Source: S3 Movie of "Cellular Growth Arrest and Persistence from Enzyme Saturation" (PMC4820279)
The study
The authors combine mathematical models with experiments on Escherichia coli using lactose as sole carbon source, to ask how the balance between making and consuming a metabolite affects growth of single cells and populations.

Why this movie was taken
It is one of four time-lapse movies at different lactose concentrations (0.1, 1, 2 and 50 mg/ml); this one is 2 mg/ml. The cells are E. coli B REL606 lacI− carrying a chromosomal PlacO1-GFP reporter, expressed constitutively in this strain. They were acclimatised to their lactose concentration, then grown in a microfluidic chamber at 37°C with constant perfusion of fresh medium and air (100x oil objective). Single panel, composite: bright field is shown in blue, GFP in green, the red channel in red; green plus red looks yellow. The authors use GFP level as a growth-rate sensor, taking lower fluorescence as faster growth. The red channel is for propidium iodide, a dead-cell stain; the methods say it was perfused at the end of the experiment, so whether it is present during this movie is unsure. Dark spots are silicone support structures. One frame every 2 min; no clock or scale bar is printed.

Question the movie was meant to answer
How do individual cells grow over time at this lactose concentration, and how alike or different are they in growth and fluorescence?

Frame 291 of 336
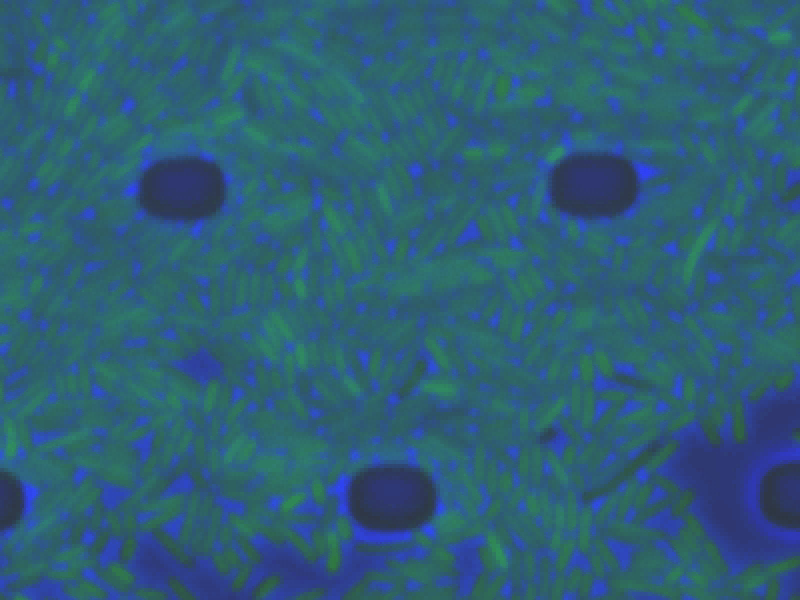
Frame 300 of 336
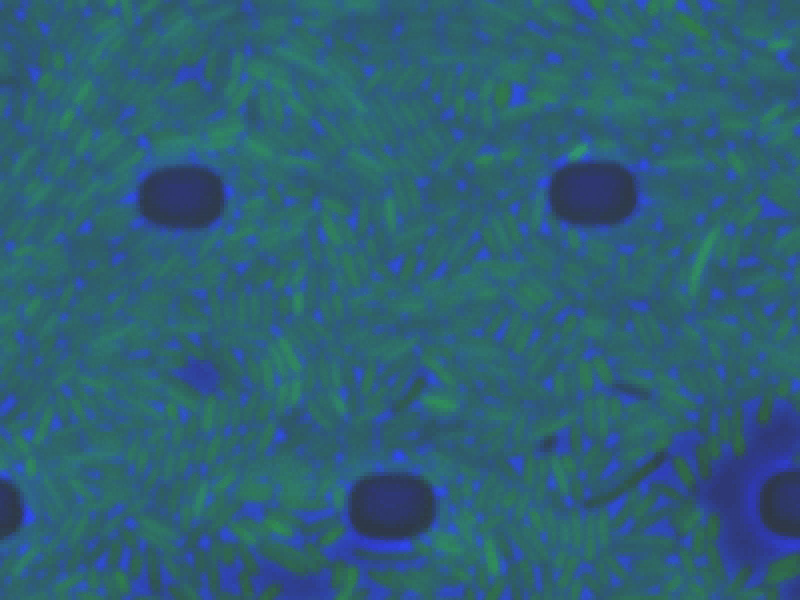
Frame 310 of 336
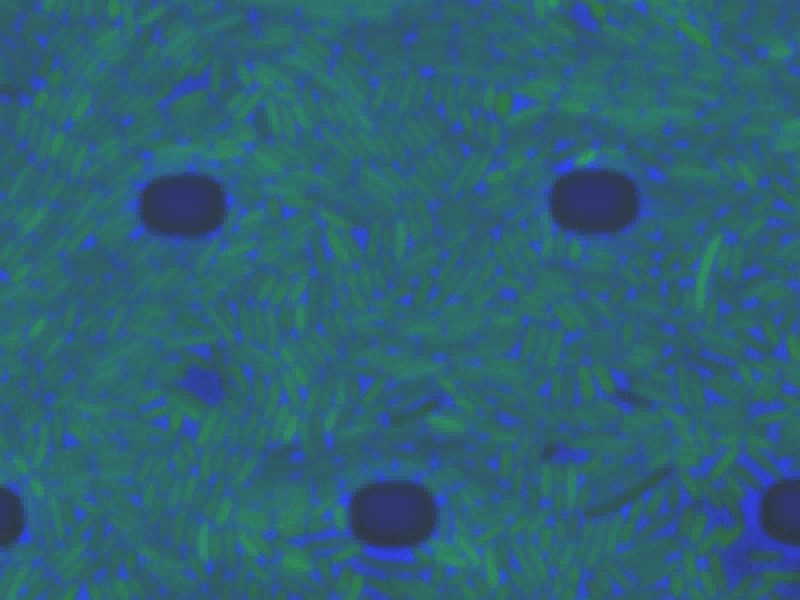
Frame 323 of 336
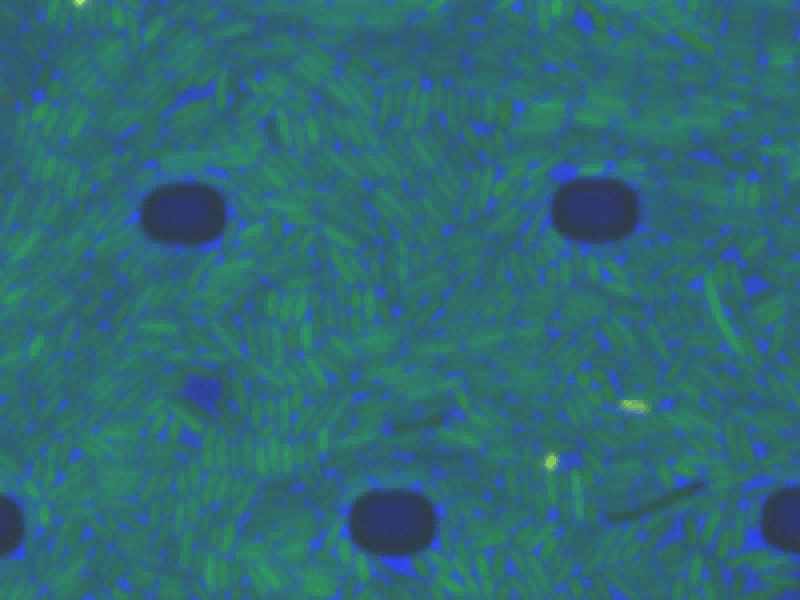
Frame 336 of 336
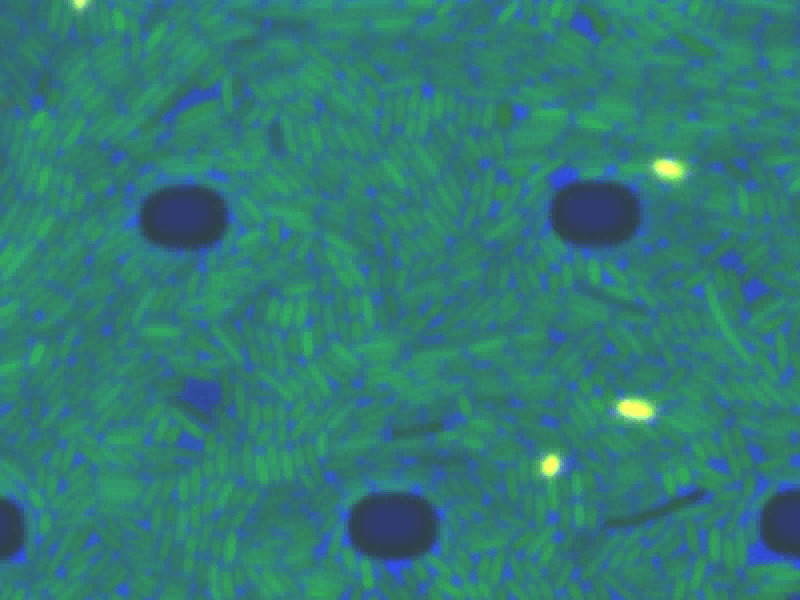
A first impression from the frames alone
Single-step GFP loss comes about an hour before dye uptake in the same cell. The rod held ordinary dim GFP for hours, then fell almost to the surrounding haze within one 2-min step early in this interval. It stayed dark and became strongly dye-positive around frames 323-326. Stable GFP cannot be lost that fast by dilution or reduced synthesis, so the envelope probably failed, letting GFP out while nucleic acid stayed inside. Abrupt GFP loss could then date deaths in a movie that was stained only at its end, and the cell's growth before the loss could be examined. That the two events share one cause is inference.

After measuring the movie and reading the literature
Dying bacterium loses GFP before dye arrives
One bacterium lost almost all its green protein within two to four minutes and later took up a dead-cell dye, but the one-hour gap reflects when the dye was added and cannot be read as a delay in the cell; such a sharp loss was confirmed in 3 of 15 stained bodies traced.

Two limits first. Dye was absent when the GFP was lost, so dye permeability at that moment cannot be tested. And no rate of such losses could be measured, because moving cells swamped the automatic search.

The first reader saw one rod go dark and later stain with the dead-cell dye. The pixels bear this out. GFP in the rod was steady, then fell from 84.2 to 70.6 between frames 291 and 292, and to 68.4 one frame later. Its earlier scatter was 0.77 per frame. The end value equals the haze in neighbouring gaps (net 0.8). Field brightness and sharpness did not change, and the same body can be followed until red appears at frame 322.

Some measurements complicate the picture. Above haze, the rod had already declined from 28 units at frame 220 to about 12-16 at frames 260-290. Neighbours moved in the same step, and no puff of green was seen beside it.

Sudden envelope failure is still the best explanation. Its strongest support is one cell in S1: it went dark at frame 238 while the enclosed gap beside it jumped from 91 to 192, then faded, and the cell later stained. A cell in S4 dimmed over two frames, became paler and later stained, but its pocket signal was too small to count as a leak. In all, 3 of 15 stained bodies traced showed a sharp loss. The S3 leak itself is inferred by analogy.

The hour between GFP loss and staining is real as an interval but says nothing about the cell. Dye was introduced only before the last frames, and debris already dark at frame 180 lit up in step with the rod. A fourth object started two frames later, so delivery or uptake varies slightly.

GFP loss is not a universal mark of death. One stained S1 cell kept its GFP until dye arrival, others seemed to dim slowly, and a dim S3 filament never stained.

The paper shows end-point staining in Fig 3 and notes that stained cells differ in GFP; the passages read do not describe sudden loss. GFP efflux with dye influx is already published for single lysing E. coli (PMC7372221), and calcein loss with dye entry for damaged bacteria (PMC5007472). What remains is a new setting for a known event, with a small practical warning: in these movies, low GFP can mean dead rather than fast-growing. Cause, and any link to lactose, are untested.

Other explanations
1. An overlying neighbour slid off, removing overlap. For: crowded field; cells moved at 291-292. Against: no cell seen over the rod; the isolated rod had net GFP of about 28 at frames 220-230 yet ended at haze, so its own GFP was lost by 292, though part of that loss was gradual. About 7%.
2. GFP quenched inside the cell, for example by acidification, rather than lost. For: the supplement calls stained cells 'depolarized growth-arrested'; no puff at the S3 rod. Against: S1 puff and paler bodies. About 6%.
3. Different cells before and after. Against: continuous sequence. About 1%.
4. Focus, scaling or bleaching: global mean and sharpness unchanged. Under 1%.
5. Dilution or reduced synthesis: too slow for the step (established knowledge), but may account for part of the slow dimming before it.
6. GFP leaks first and dye can enter only about an hour later. Not needed and not testable, since PI was absent before.

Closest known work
Nearest: PMC7372221 (opened by keyword; Curr Biol 2020). E. coli self-lysis under colicin is 'characterized by efflux of GFP and simultaneous influx of PI' in time-lapse at 5-min frames. Same: GFP out and PI in as the sign of lysis in single cells. Different: colicin lysis system, induced reporter, PI present throughout; here no added lysis trigger, lactose-grown lacI- REL606, PI only at the end.
PMC5007472 (opened by keyword; Sci Rep 2016): continuous low PI in a microfluidic device; bacteria with injured walls lost calcein while PI entered. Same: loss of a cytoplasmic fluorophore at death. Different: calcein, antibiotics, C. glutamicum.
PMC11292251 (abstract only): calcein leakage as a sign of membrane damage in single E. coli.
Left as new: only the setting, i.e. a few such events in lactose-perfused cells of this data set. The event itself is not new.

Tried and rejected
Automatic search for one-frame GFP losses: 1043 (S3), 855 (S4), 94 (S2) and 1308 (S1) candidates, dominated by moving cells; no rate is claimed. The end-point list held 24 red objects (4 in S3, 9 in S4, 1 in S2, 10 in S1); 14 in S1, S2 and S4 plus the S3 rod were traced, the others not (small, edge, or without a clear body beforehand). Fixed-mask traces: sharp steps at S1 (34,506) and S4 (745,402), both checked by eye. The step at S1 (290,128) near frame 320 coincided with neighbours rearranging and was rejected. Slow declines at S1 (760,400), S1 (380,284) and S4 (182,293) could not be separated from mask drift. S1 (733,517) was dark throughout. Other S4 bodies and the S2 body gave no usable step. S1 (413,51) kept its GFP. A dim filament in S3 (GFP 82.7, against 76.2 and 74.6 in stained bodies) stayed unstained, maximum red 54: dimness alone does not mean death.
Rejected from my first draft: that stained objects light up together in every movie. In S3 onsets are 322, 322, 322 and 324; in S4 bodies light up at different frames between about 306 and 310; S2 has only one.

